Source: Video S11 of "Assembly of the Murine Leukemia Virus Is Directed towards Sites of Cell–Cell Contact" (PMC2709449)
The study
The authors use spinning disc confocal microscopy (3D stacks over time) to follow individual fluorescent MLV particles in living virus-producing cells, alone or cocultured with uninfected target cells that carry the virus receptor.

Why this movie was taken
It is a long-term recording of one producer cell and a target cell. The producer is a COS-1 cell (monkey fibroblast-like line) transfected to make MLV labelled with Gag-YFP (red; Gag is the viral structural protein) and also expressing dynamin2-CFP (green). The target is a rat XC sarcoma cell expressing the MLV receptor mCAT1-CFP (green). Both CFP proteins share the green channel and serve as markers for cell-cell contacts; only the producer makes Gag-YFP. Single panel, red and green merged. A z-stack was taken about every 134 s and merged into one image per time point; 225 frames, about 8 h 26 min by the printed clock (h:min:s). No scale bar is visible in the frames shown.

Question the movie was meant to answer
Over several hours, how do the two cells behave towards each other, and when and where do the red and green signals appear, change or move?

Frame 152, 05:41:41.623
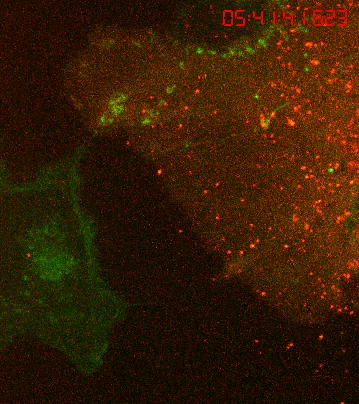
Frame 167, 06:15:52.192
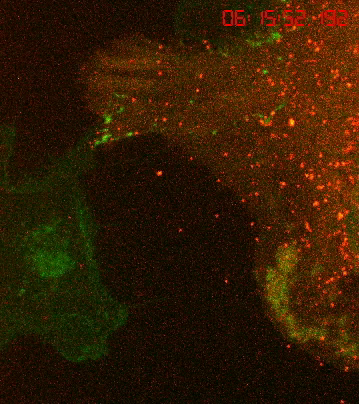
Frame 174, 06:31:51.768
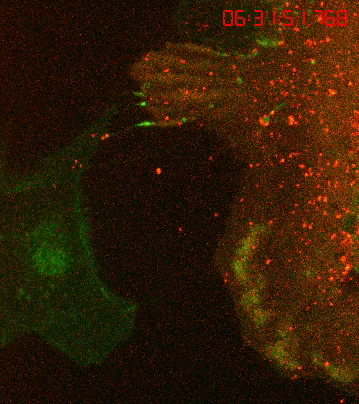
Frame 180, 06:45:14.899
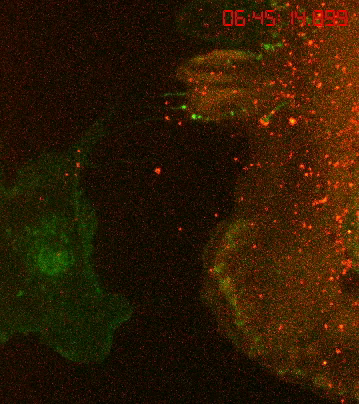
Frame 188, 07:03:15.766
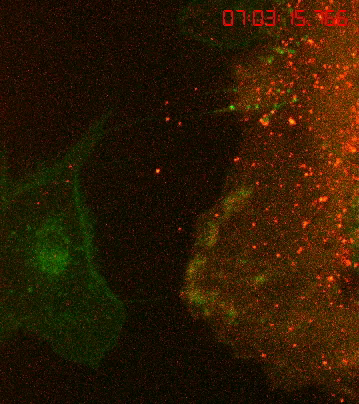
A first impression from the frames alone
A CFP streak and its neighbouring Gag puncta hold the same place for about three hours while the producer's margin moves around them. Frames: an oblique CFP streak is present from about 5:23 to 8:26. It keeps nearly the same position and angle, with a bright Gag punctum at its lower end and a second one nearby that also hardly move. The lobe in front of it forms, stripes, collapses and refills during this time. Inference: a structure this still in a moving cell is probably held to the substrate from below. It could be target membrane trapped under the producer, a ventral dynamin2-coated adhesion, or a tubular invagination with stalled Gag assembly. The notes discuss its identity but not its fixity relative to the substrate, which argues against a freely trafficking endosome.

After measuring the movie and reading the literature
Green streak stays put under shifting cell edge
In one recorded cell, a short green strand left over when a longer strand broke up stayed in the same spot for about three hours while the virus-producing cell's edge advanced and retreated around it; what the strand is made of and what holds it are not known.

What cannot be told comes first. Receptor and dynamin share one green channel, image stacks were merged, and no adhesion marker was used, so neither the streak's identity nor what holds it was tested. This is one streak in one cell in one movie.

What is seen is firm. After removing stage drift measured on Gag particles outside the cell, the streak's sideways position varies by 0.21 px and its angle by 1.5 degrees across 15 of 15 blocks, frames 150-224. One block at frames 200-204 deviates by about 0.5 px, and contrast roughly halves by the end. The lobe in front spreads, retreats almost to the streak and refills. The streak's outer half is green without matching red, so it is not Gag bleed-through.

The neighbouring Gag puncta are older than the streak but less still: they jitter more than outside particles, and one shifts about 4 px. In the later window 41 of 114 Gag puncta stayed within 5 px, against 11 of 126 random starts; in the earlier window only 14 of 121 did, without drift correction. Still puncta are therefore not unique to this spot, but not the rule.

The still frames missed the streak's origin. A target filopodium tip reaches the Gag cluster at frames 118-124. A long green line, part of which was already visible deeper in the producer, then reaches the cluster and bends there. At 143-145 it breaks up and its middle part becomes the streak. A filopodium-like line from the target side meets the cluster at 146-148. Another arrives near frame 190.

A contact remnant is my leading reading (about 40%), only just ahead of a producer membrane tubule coated by dynamin (about 35%). Against the first, the streak brightened before the incoming line visibly met it, and the parent line came from the producer's interior side. A freely moving endosome is argued against by the measured fixity; a tethered one is not excluded.

No streak of this kind was seen in 0 of 4 independent movies opened; in S8, the only other COS-1 movie opened, target filaments persisted but moved with the producer's margin. Figure 12, which shows this experiment, and the text searched do not report it, though the paper describes target membrane anchored in dynamin-rich areas. A review reports that MLV-infected cells tear off and take in pieces of target filopodia. Left as new is only the long stillness of one fragment. Separate colours, z-sections and an adhesion marker would decide it.

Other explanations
1) Producer dynamin2-coated tubule or plasma membrane invagination with no target membrane, about 0.35: fits CFP without Gag, the line from the interior, and brightening before the target line arrives. Against: three target filaments converge on this place; could be coincidence or the retracting edge bringing them there. 2) Dynamin2-CFP on a microtubule or actin bundle, about 0.12: fits the long curved line; a short fragment still for 3 h is less expected. 3) Filopodium of another target cell (one lies at the top of the field, or one off-field to the right) trapped under or over the producer, about 0.1: fits the line's direction; source not seen. 4) Freely trafficking endosome, about 0.03: argued against by offset SD 0.21 px and steady angle, while another green head moved about 40 px in about 5 frames. A docked or tethered tubular endosome is not excluded and falls under rival 1. 5) Artefact: bleed-through excluded in the outer half by flat red; frozen frames by minimum frame difference 10.3; fixed camera pattern by its appearance through visible remodelling.

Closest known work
Nearest opened: PMC4785137, a review citing Sherer et al. 2007 and LeBrasseur 2007: an MLV-infected cell pulls target filopodia, 'tears off and takes in chunks of filopodial membrane by endocytosis', tips colocalise with dynamin2. Same, if the green is target membrane: filopodial material taken into an MLV producer. Left as new: only the roughly three-hour stillness of one fragment, not found in the passages read. PMC2628976 (tried as Sherer 2007, id from memory) was not available. PMC2766258 (opened): HIV-1 Gag clusters with a stationary intensity phase, quoted immobile Gag clusters, particles bound to the coverslip; no CFP filament. PMC3726685 (opened): immobile virions packed in macrophage compartments; different virus and structure. PMC8371123 (opened): dynamin-held deep plasma membrane invaginations; no virus and no static streak in passages read.

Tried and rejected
Moment-based angle (-19 to -42 deg, contaminated by nearby spots) was replaced by a ridge fit. CFP enrichment at A: green/red 0.41 against a puncta median of 0.27, but red is saturated in 82% of frames and a Gag particle outside the cell gives 0.40, so no excess is claimed; B (0.67) is higher but saturated in every frame. Outside particle first tracked from a wrong seed, redone. Threshold margin position proved unreliable; row intensities and images used. Random-start control was run only for frames 150-225. The earlier claims that still Gag puncta are common throughout and that the streak was unchanged by the filament at 188-194 are withdrawn, because of the 12% count at 75-150 and the deviating block at 200-204.

